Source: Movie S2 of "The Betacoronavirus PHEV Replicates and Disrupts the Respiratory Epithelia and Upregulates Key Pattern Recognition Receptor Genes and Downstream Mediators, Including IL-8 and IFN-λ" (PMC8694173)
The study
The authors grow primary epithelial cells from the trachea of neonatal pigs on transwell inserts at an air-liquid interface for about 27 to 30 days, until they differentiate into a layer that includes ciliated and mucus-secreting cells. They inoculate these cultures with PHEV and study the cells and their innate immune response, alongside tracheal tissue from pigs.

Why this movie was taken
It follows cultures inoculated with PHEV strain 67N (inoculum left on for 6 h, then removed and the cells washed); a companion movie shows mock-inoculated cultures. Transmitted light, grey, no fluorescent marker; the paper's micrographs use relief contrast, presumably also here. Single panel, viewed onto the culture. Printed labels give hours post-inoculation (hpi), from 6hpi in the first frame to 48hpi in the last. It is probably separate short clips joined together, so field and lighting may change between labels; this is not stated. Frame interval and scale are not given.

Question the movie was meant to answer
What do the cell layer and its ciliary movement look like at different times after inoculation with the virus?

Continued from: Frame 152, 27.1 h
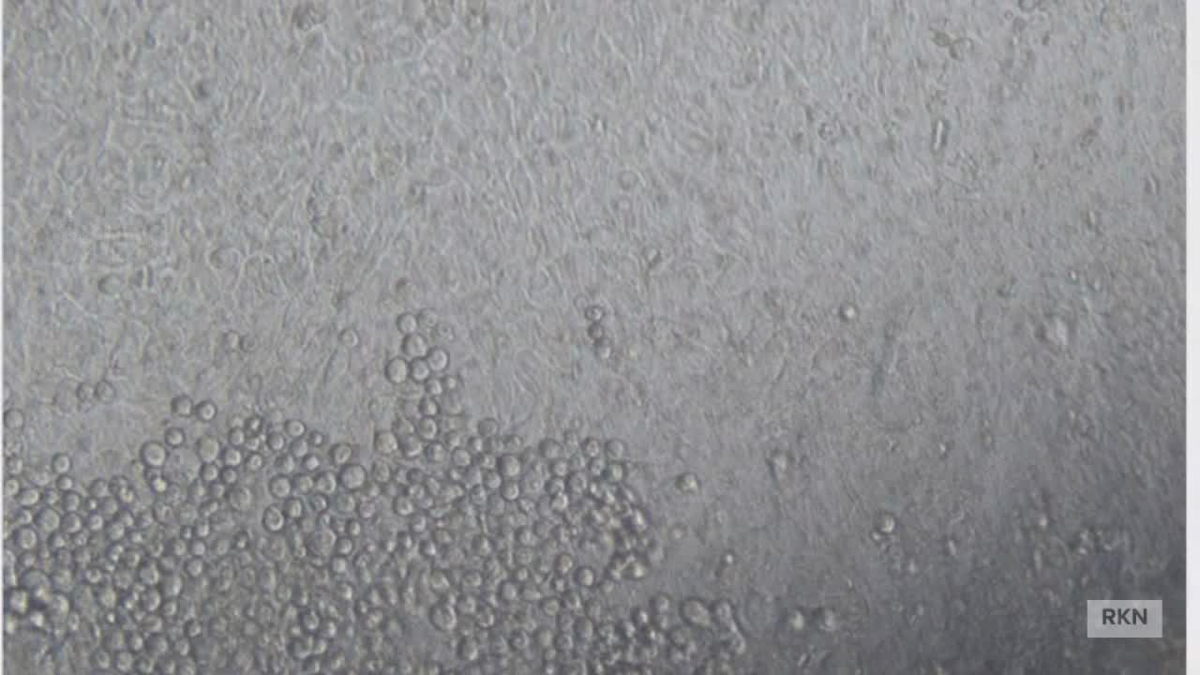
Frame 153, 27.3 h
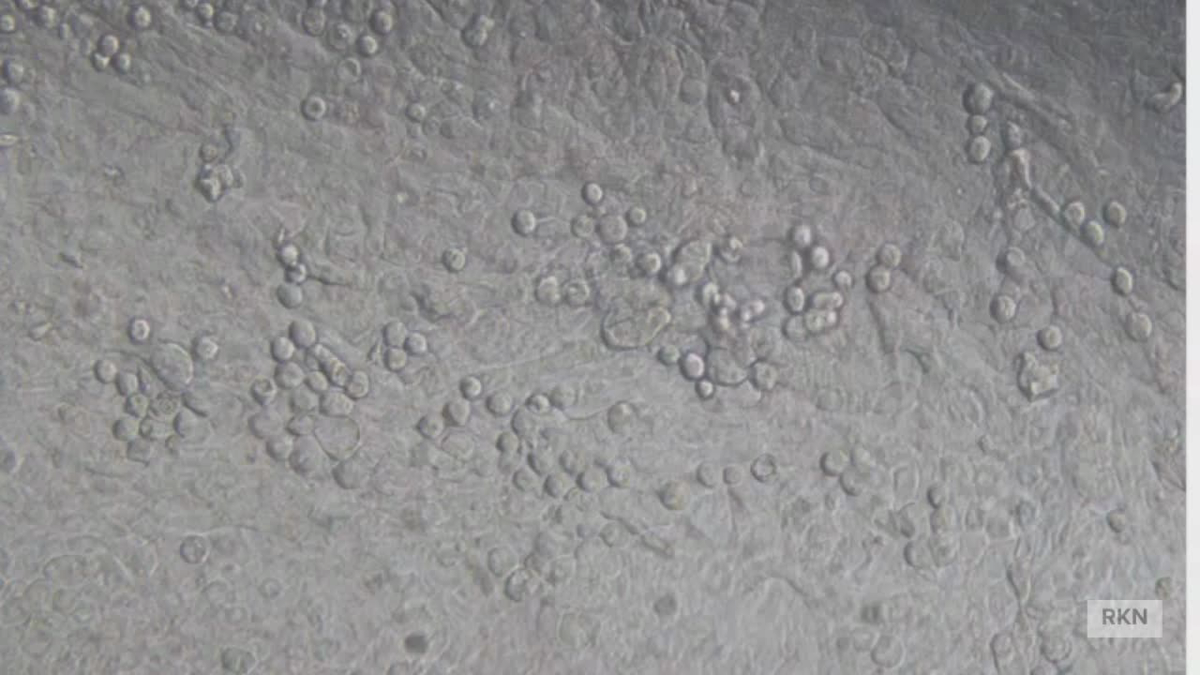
The epithelium here is almost certainly another field from a later clip: none of the 24 hpi landmarks remain and no new label is visible yet, so the infection time is open. The switch is not cells dispersing from the crowded patch.

Rounded cells now sit in small clusters, pairs and chains over a rougher layer with ridges, long strands and some large, pale, flattened outlines. Several cells line up along a branching strand, perhaps mucus holding shed cells or the raised edge of a fold. Flattened outlines could be cells spreading to cover places that neighbours have left, as airway epithelia do in repair, but no bare membrane is identifiable. A few angular, crumpled bodies differ from the smooth spheres and may be shrunken dying cells or debris.

This mixture would fit cell injury by PHEV, yet a different field, focus or ordinary turnover could also produce it. Ciliary beating cannot be read from one frame.

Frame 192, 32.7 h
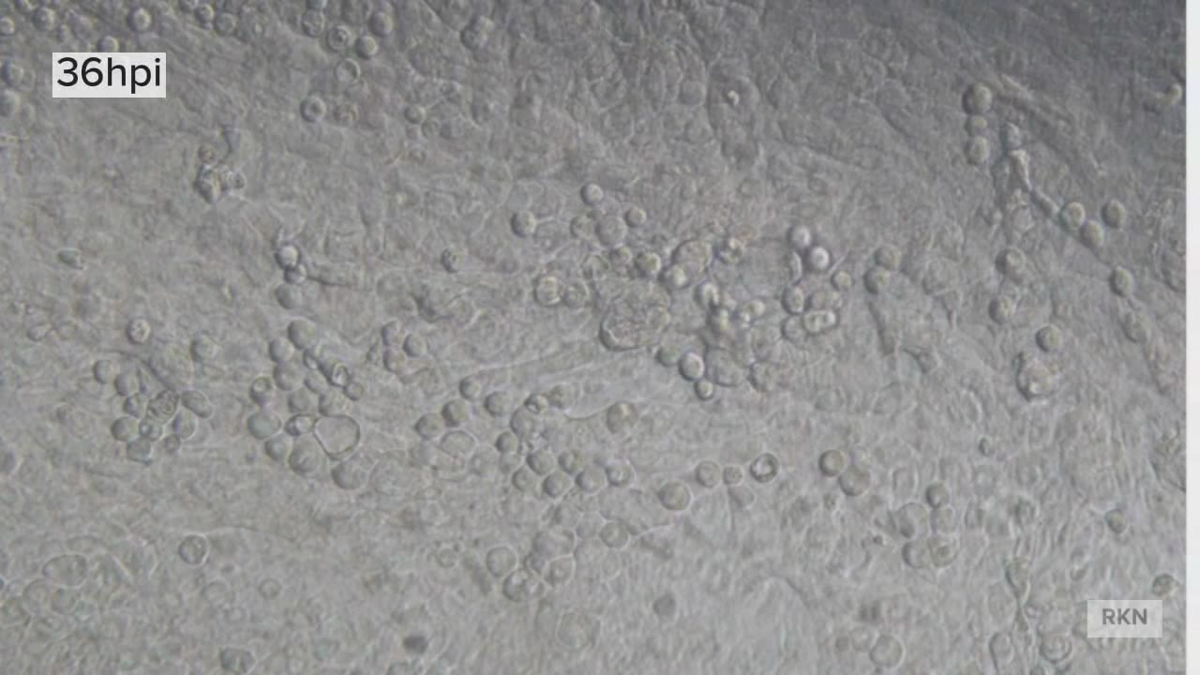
The epithelium, now dated to 36 hpi by its label, is strikingly still. The rounded cells in clusters, in pairs and along the branching strand hold their neighbours, and none detaches, bursts or opens a gap. Many bright rims soften while other outlines sharpen across the field, which fits a shift in focus rather than cells changing shape together. The scattered shimmering seen at 24 h is almost gone: one spot by a bright cluster cell stands out. In the mock culture at 36 h, crowded rounded cells jostle and drift. That contrast fits reduced ciliary movement after PHEV, but the two fields differ in place and in looseness of their cells.

The new level revises two of my readings. The most angular body near the strand now looks smoother, so its crumpled shape is weaker evidence of a shrunken dying cell. One large pale outline beside a cluster becomes a smooth closed ring, more like a swollen cell or bleb than a cell spreading in repair, while another body shows granular contents. Swelling, stranding, vacuolation and clustered rounded cells were marked by 36 h in similar PHEV-inoculated cultures (PMC8316118), so these shapes are probably viral injury, although none is seen developing here.

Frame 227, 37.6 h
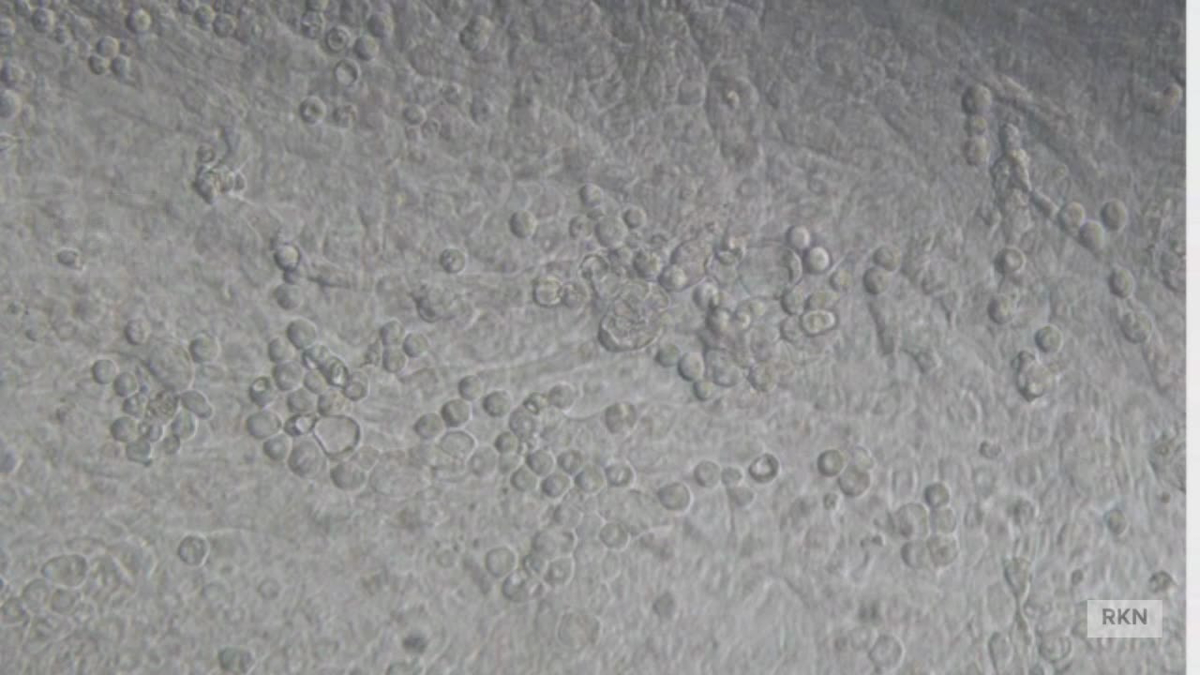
The epithelium keeps its structure to what looks like the end of the 36 hpi clip, since the label has faded while the same cells remain. The rounded cells in clusters and along the strand hold their neighbours, and none detaches or bursts. Rims in the central cluster soften while other outlines, including a large pale one beside the granular cell, gradually sharpen; this fits further slight refocusing rather than new swelling. The small group of round cells uncovered where the label sat was already there before the label appeared, so it is not newly shed.

The closed ring I suggested was a swollen cell or bleb does not enlarge, so it gives no evidence of active swelling. One irregular, crumpled clump away from the strand stays angular through the focus change, so its shape is probably real. It could be shrunken dying cells or mucus-bound debris.

No rounded cell is carried and no shimmering patch is convincing: the one place that varies most is a small dark body changing with focus. In the mock culture at 36 h many rounded cells move, so ciliary movement here is probably weak or absent, though slow or out-of-focus beating could be missed.

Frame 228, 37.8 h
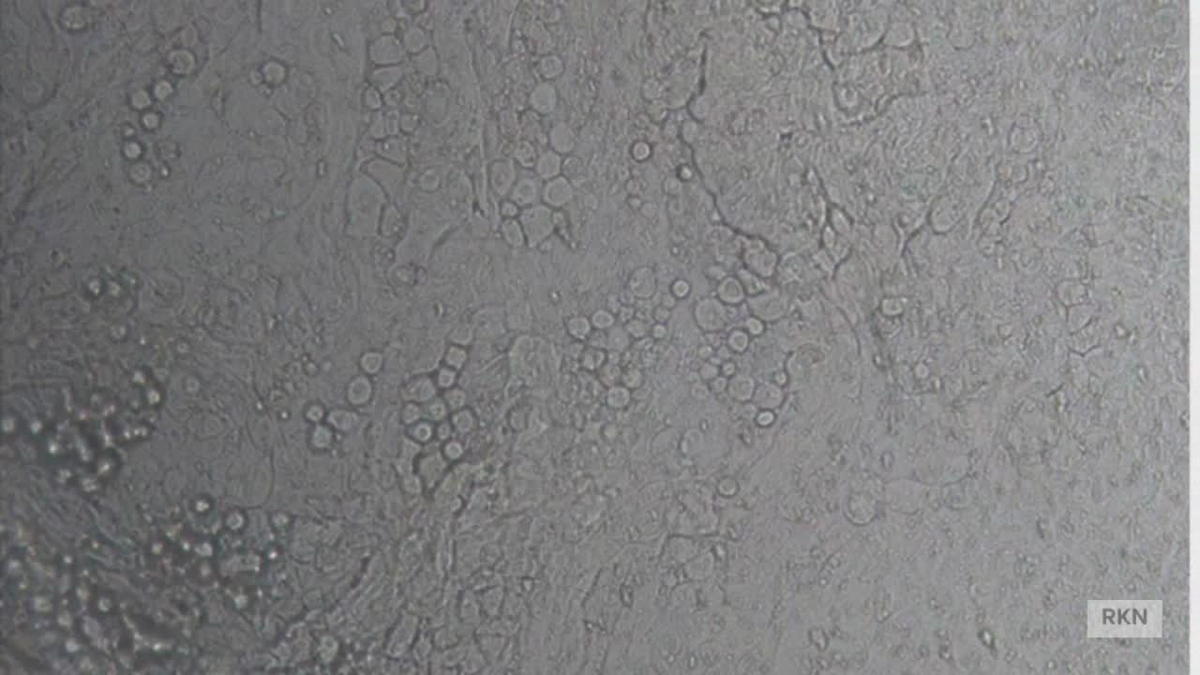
The epithelium here is almost certainly yet another field. No cell from the 36 hpi clip can be recognised, so the switch is not clusters breaking up within moments. No label is visible yet; since the printed times end at 48hpi, this is probably that clip.

Small groups of cells have closely fitted, angular outlines that grade into smooth rounded ones. This suggests that some rounded bodies are still packed among neighbours within the layer, not all shed onto it. Dark, branching lines run between or beside some groups. They could be borders where neighbours are pulling apart, as weakened junctions would allow, but creases or thin cell processes would look similar.

Away from the groups the surface is finely grained with few clear cell borders. That could mean cell loss, or simply a focal level that misses them, and bare membrane cannot be identified. Neither injury by PHEV nor ciliary beating can be judged from one frame of a new field.

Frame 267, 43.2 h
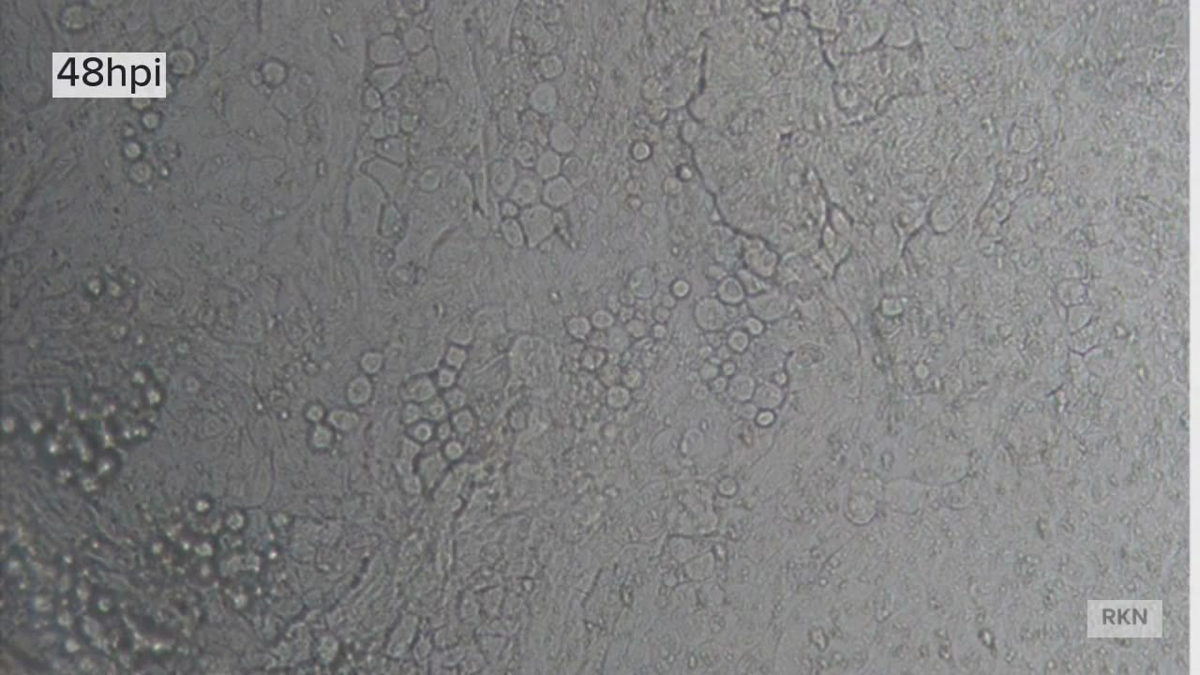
The epithelium, confirmed by its label as the 48 hpi clip, is almost motionless. The angular groups, the rounded chains and the dense clusters all keep their neighbours, and no cell detaches or bursts. The dark branching lines neither widen nor lengthen, so I see no active pulling apart of junctions. This stretch is probably only seconds long, however, and slower retraction or extrusion would go unseen.

One exception is a small bright speck at the edge of a dense cluster, which sways in place by roughly a tenth of a cell width. It could be loosely tethered debris moved by fluid or by a few remaining cilia. No cell is carried across the surface, whereas in the mock culture at 48 h rounded cells drift and swing in short chains. This fits lost ciliary movement after PHEV, although the fields are not matched.

Focus stays nearly constant, so cells can be compared within one level. The dense clusters have bright centres and dark rims, while the central groups show thin, fitted outlines. The clustered cells are probably rounder or sit at another height. In similar cultures PHEV damage was more pronounced at 48 h than at 36 h (PMC8316118).

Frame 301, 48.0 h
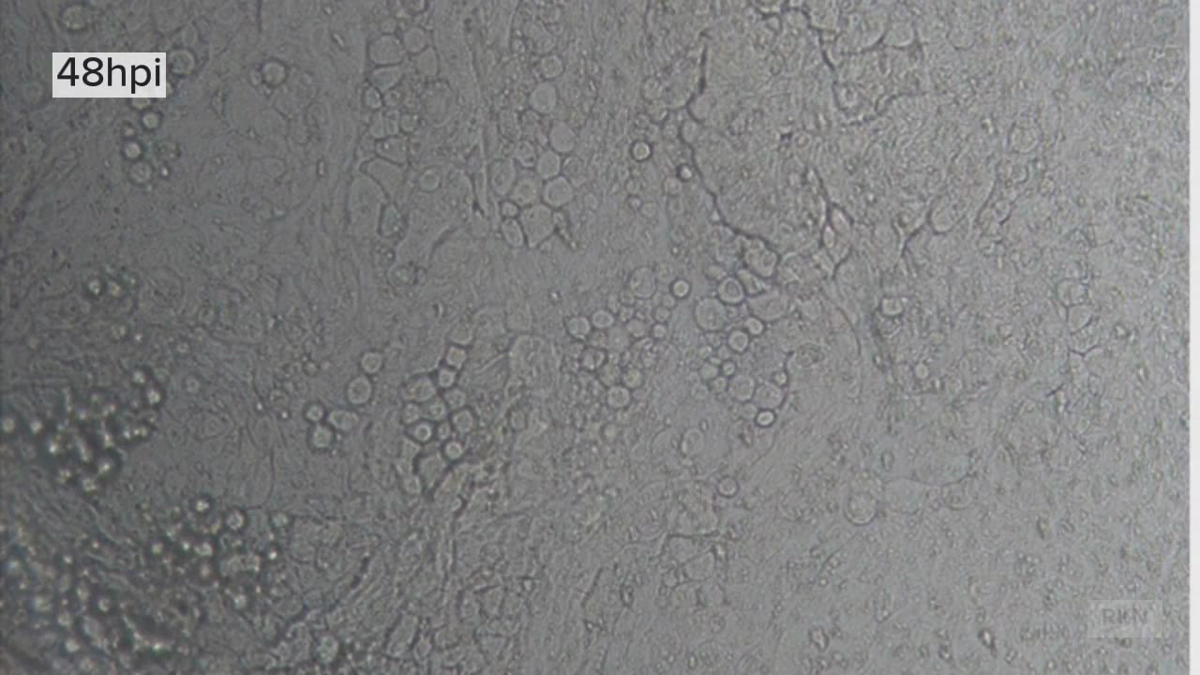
The epithelium stays almost unchanged to the end of the 48 hpi clip: clusters, chains and angular groups keep their neighbours, the dark branching lines do not extend, and no cell detaches. In the finely grained region, the small specks and the few faint cell outlines also hold their places, so they are probably cell surface texture or stuck debris. Only the bright speck by the dense cluster goes on swaying in place. Transport is not visible, and nothing shimmers as widely as at 24 h.

Across the clips, rounded cells in dense groups are more conspicuous from 24 h onward than at 6 h. The mock cultures also show crowded rounded cells at 24 and 36 h and scattered groups at 48 h, so the grouping alone is not a viral effect. Movement separates the two better: mock rounded cells jostle or drift at 24, 36 and 48 h, while those after PHEV are nearly fixed at 36 and 48 h. That is what loss of beating cilia would produce, and ciliary destruction from about 36 h is reported for such cultures (PMC11209522). Stickier mucus or an unlucky choice of field could also hold cells still, and cilia staining is still needed.

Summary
Pig tracheal epithelium is a sheet of ciliated, mucus-secreting and basal cells held together by junctions; its beating cilia move mucus, and basal cells replace lost neighbours. A betacoronavirus that enters replicates in the cytoplasm and may weaken junctions, kill cells or remove cilia.

The printed labels give separate clips, each a different field and probably only seconds long. At 6 hpi the layer is continuous, with scattered rounded bodies and a few small patches that shimmer in place. At 24 hpi hundreds of nearly spherical cells crowd beside a streaked layer; several patches shimmer, and one granular body slides about two cell widths toward the crowd. At 36 hpi rounded cells form clusters and line a branching strand, alongside large pale outlines and a closed ring, and hardly anything moves. At 48 hpi dense clusters, rounded chains and angular groups with dark branching lines are almost motionless, apart from one swaying speck.

Most other changes within clips were shifts of focus. No cell was seen rounding up or leaving the sheet.

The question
The cell layer is continuous at 6 hpi and more irregular at 24 to 48 hpi, but mock cultures also carry crowded rounded cells at 24 and 36 hpi and scattered groups at 48 hpi. Rounded groups alone therefore do not show viral injury. The strands, swollen outlines and clusters at 36 and 48 hpi match damage described in similar PHEV-inoculated cultures (PMC8316118), so injury is probable.

Ciliary movement can be judged only indirectly, because single cilia are not resolved. Local shimmering at 6 and 24 hpi, and the sliding body at 24 hpi, suggest that cilia still beat. At 36 and 48 hpi the inoculated fields are nearly still, while mock rounded cells jostle and drift. Reduced or lost ciliary movement after 24 hpi is the best reading, and it agrees with a later study (PMC11209522). Fields, focus and cell looseness differ between movies, so beat rate and the extent of loss remain unmeasured.

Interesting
1. Stillness separates PHEV from mock better than rounding does. At 36 and 48 hpi rounded cells are fixed after PHEV but move in mock. Lost ciliary drive, stickier mucus or choice of field could each explain this. Confidence is moderate. High-speed imaging of marked, matched fields with added beads, then cilia staining, would separate them.

2. Rounded cells line a branching strand at 36 hpi. It may be a strand of stretched cell cytoplasm, mucus tethering shed cells, or a raised fold. Confidence is low. Membrane and mucin staining with optical sections, and gentle mucus-dissolving washes, would test it.

3. Dark branching lines run beside angular cells at 48 hpi, and did not lengthen during the clip. They could be borders where junctions have weakened, or creases. Confidence is low. ZO-1 and E-cadherin staining, with electrical resistance measured over time against mock cultures, would show whether the barrier fails.

